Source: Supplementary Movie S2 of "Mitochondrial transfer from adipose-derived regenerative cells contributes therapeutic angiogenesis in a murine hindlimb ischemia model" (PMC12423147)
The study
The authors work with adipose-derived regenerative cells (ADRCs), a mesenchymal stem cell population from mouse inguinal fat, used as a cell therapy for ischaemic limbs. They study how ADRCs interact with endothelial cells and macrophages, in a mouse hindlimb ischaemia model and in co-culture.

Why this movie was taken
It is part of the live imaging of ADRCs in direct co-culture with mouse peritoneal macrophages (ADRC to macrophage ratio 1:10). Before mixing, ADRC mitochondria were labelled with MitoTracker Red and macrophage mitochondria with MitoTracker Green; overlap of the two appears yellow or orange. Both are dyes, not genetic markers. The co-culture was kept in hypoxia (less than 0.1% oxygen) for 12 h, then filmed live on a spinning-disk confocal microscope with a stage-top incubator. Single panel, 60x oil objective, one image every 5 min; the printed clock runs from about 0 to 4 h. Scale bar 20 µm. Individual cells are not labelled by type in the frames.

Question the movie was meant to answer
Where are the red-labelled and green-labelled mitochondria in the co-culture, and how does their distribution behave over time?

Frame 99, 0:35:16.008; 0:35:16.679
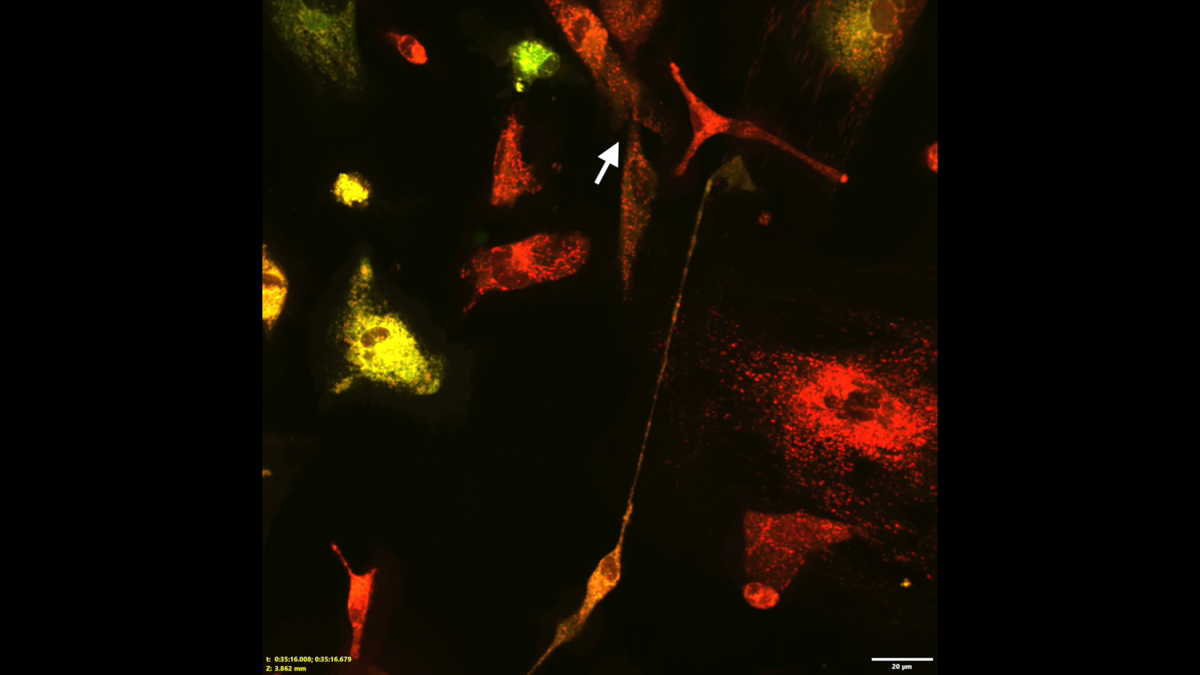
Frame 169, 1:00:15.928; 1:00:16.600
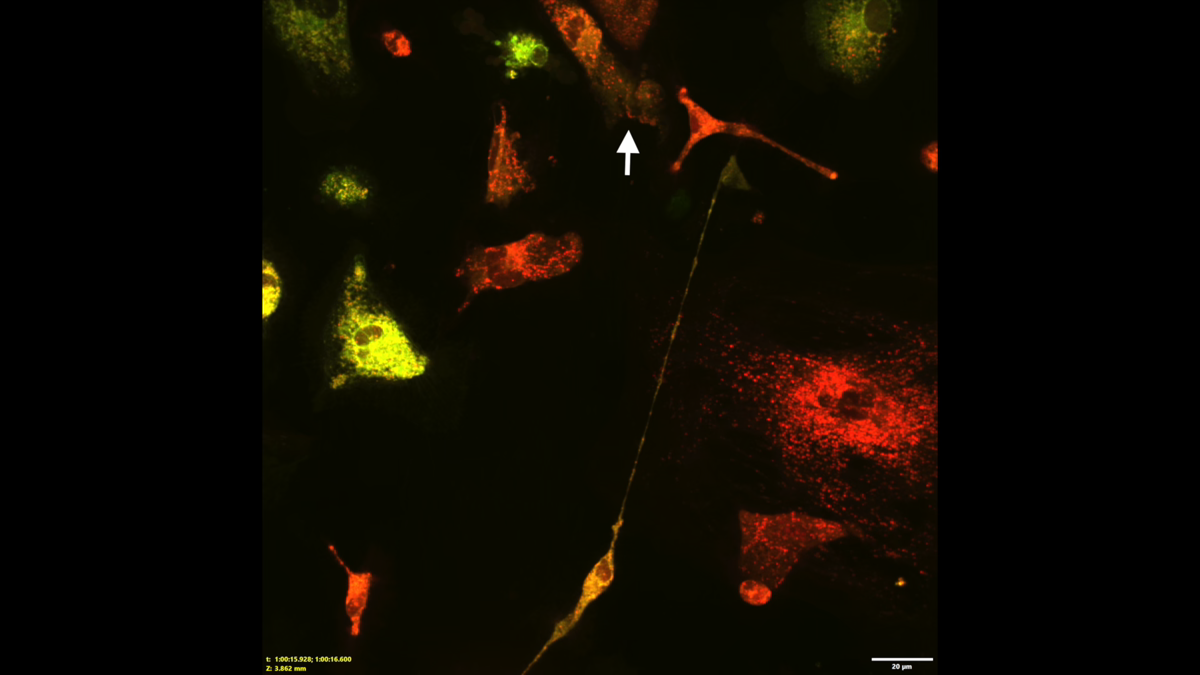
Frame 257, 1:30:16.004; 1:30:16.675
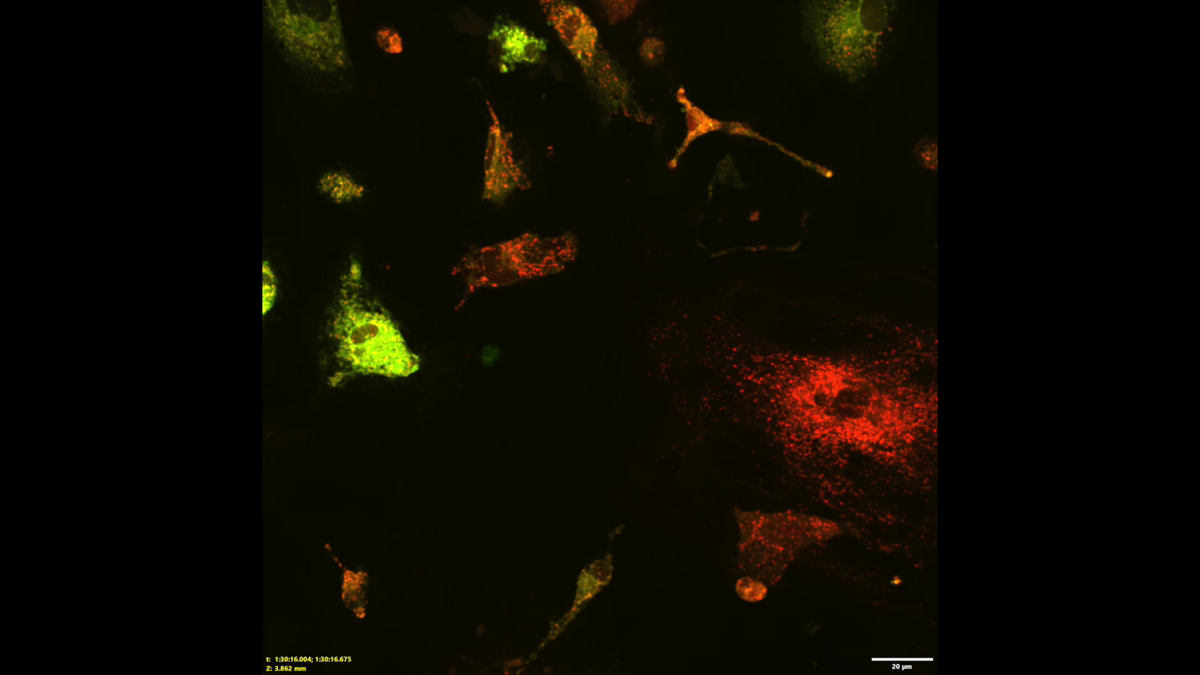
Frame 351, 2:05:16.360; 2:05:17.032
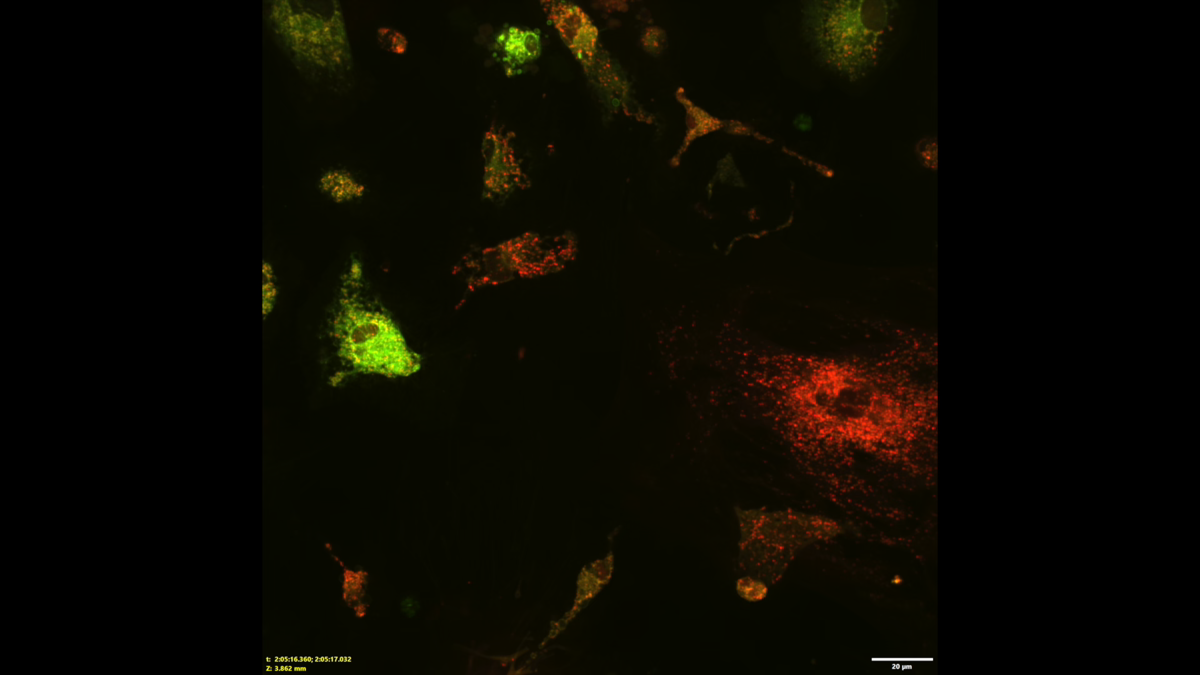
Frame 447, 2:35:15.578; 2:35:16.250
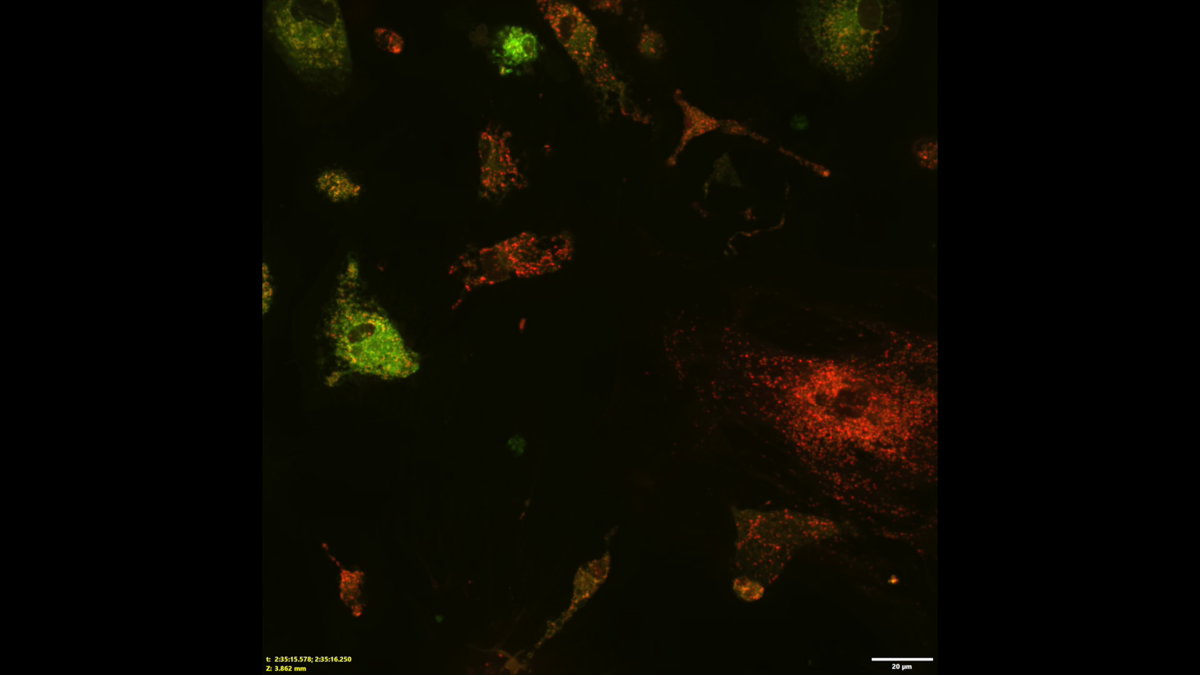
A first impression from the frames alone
Neighbouring double-labelled cells go through the same dye-balance cycle at different times. Frames: each cell starts with both dyes strong, shifts toward MitoTracker Green, then drifts back toward Red. The compact cell shifts first (about 0:25-0:55), the left-edge cell next (about 0:35-1:20), and the triangular cell last (most Green-dominated about 1:25-2:20, back by about 3:10). All share one illumination schedule, so bleaching alone should shift them together. Knowledge: MitoTracker Red dyes depend on membrane potential for loading and can leave or unquench when mitochondria depolarise, while Green is less dependent. Inference: the cycle may be a per-cell clock of mitochondrial failure. In the triangular cell it comes before the visible collapse at 2:55. That would make overlap colour a readout of cell state as much as of transfer. Saturation in the brightest cell could delay its apparent shift.

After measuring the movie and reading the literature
Co-cultured cells change dye colour at different times
In one field, 10 of 13 measured cells became relatively greener and then redder again as both mitochondrial dyes faded, each on its own schedule, so the colour of a cell can change without mitochondria being passed on; why it happens was not tested.

What could not be tested comes first: there is no potential sensor, death dye, single-dye culture, FCCP control or unilluminated field, so the cause of the colour change is inference.

The observation itself holds. The three named cells turn greener and later redder in the order compact, left-edge, triangular, with peaks at 60, 95 and 115 min (3 of 3). The order survives nine unmixing settings and restriction to pixel positions that never saturate (65, 90, 115 min), so display saturation does not produce it.

Two parts of the description need changing. It is not a cycle: both dyes fall to a fraction of their start, and the late redness is a residue. And it is not special to these cells: 10 of 13 cells measured rise and then fall in green fraction, including cells that begin nearly pure red; 3 do not, among them a large ADRC-like cell. Two of the ten are weak or dim and one has a contaminated early trace. In S3, the 100x movie of the same co-culture, 3 of 11 regions show it; in the HUVEC movie S1, 0 of 7.

One initially red cell is the clearest. Its green rises from 5 to 84 thousand units while red falls, then within about 10 min its nucleus swells and its diffuse signal vanishes. That looks like membrane rupture. I cannot extend this to the rest. In 6 of 6 cells with a usable event, punctate red is kept better than diffuse red, but green is lost more than red in only 3 of 6, and less in the other 3. The compact cell reddens slowly for three hours after its event. Slow fading of residual green explains the return at least as well as rupture.

I favour asynchronous per-cell decline (about 60%), perhaps helped by light: CMXRos with laser is reported to depolarise mitochondria (PMC6009383, abstract only), and CMXRos is held covalently (PMC11083894). Cell-dependent bleaching remains a serious rival. Why green rises in red cells is open: unmasking from quenching, dye uptake, autofluorescence or photoconversion, the last weakened by a fivefold spread in yield over five cells.

The proposed clock before collapse fails as a rule, since the compact cell contracts before its colour peak.

The paper shows this field in Fig. 3B and profiles in Fig. S3 as evidence of transfer, without discussing the sequence. The nearest paper opened, PMC10917768, already warns against MitoTracker as a transfer marker. What is left is a modest further warning about colour.

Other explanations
1. One common bleaching curve (5%): red reaches 50% at 10-130 min depending on cell, and some cells show steps. Bleaching at cell-dependent rates (dye load, thickness, oxygen) is not excluded and may account for much of it (25%).
2. Display saturation as the source of the order (5%): fails in the never-saturated-pixel test, 3 of 3 cells.
3. Focus or drift (5%): printed z constant, neighbours change at different times; early whole-field shift up to about 12 px over 40 min, cell movement included. Affects the left-edge cell most.
4. Energy transfer: red quenches green and green is unmasked as red leaves (30% as a contributor). Untested; a lead from memory.
5. Photoconversion of red to green (15% as a contributor): green gained per red lost varies fivefold over 5 cells (0.044-0.218), against one fixed yield, not excluded.
6. Green dye uptake or autofluorescence in red cells (25% as a contributor): not separable.
7. Mitochondrial transfer as the cause of these colour changes (5%): whole cells change, including isolated ones; I did not track single mitochondria.
Contributors 4-6 are not exclusive.

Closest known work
Nearest opened: PMC10917768 (opened by keyword): MitoTracker Red and Green signals reach other cells and are not a faithful sign of mitochondrial transfer. Same caveat for this kind of assay; it concerns dye moving between cells, not colour changing within a failing cell.
PMC11083894 (opened by keyword): CMXRos covalently held and kept after potential loss; mentions phototoxicity and bleaching. No two-dye time course.
PMC6009383 (abstract only): CMXRos plus confocal laser depolarises mitochondria, apoptotic signs within 2 h. Same dye; no green dye or co-culture.
PMC13030966 (abstract only): MitoTracker passes from astrocytes to neurons independently of mitochondria.
What is left as new: the staggered within-cell colour sequence in a two-MitoTracker co-culture, in 10 of 13 cells of one movie and 3 of 11 regions of another. Quenching of MitoTracker Green by red dyes is from memory; searches 29 and 35 found no paper to open.

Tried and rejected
Saturation as source of the delays. One common bleaching curve. Fixed-yield photoconversion. Membrane rupture as the general cause of the return to red: green lost more than red in only 3 of 6 cells. Automated event times in compact, left-edge and tripod cells landed on early fading or shape change and were not used. S3 topMac peak: signal near zero. S1 smallorange peak at 3-12% of starting signal. Early spindle and tripod totals include overlapping red cells.

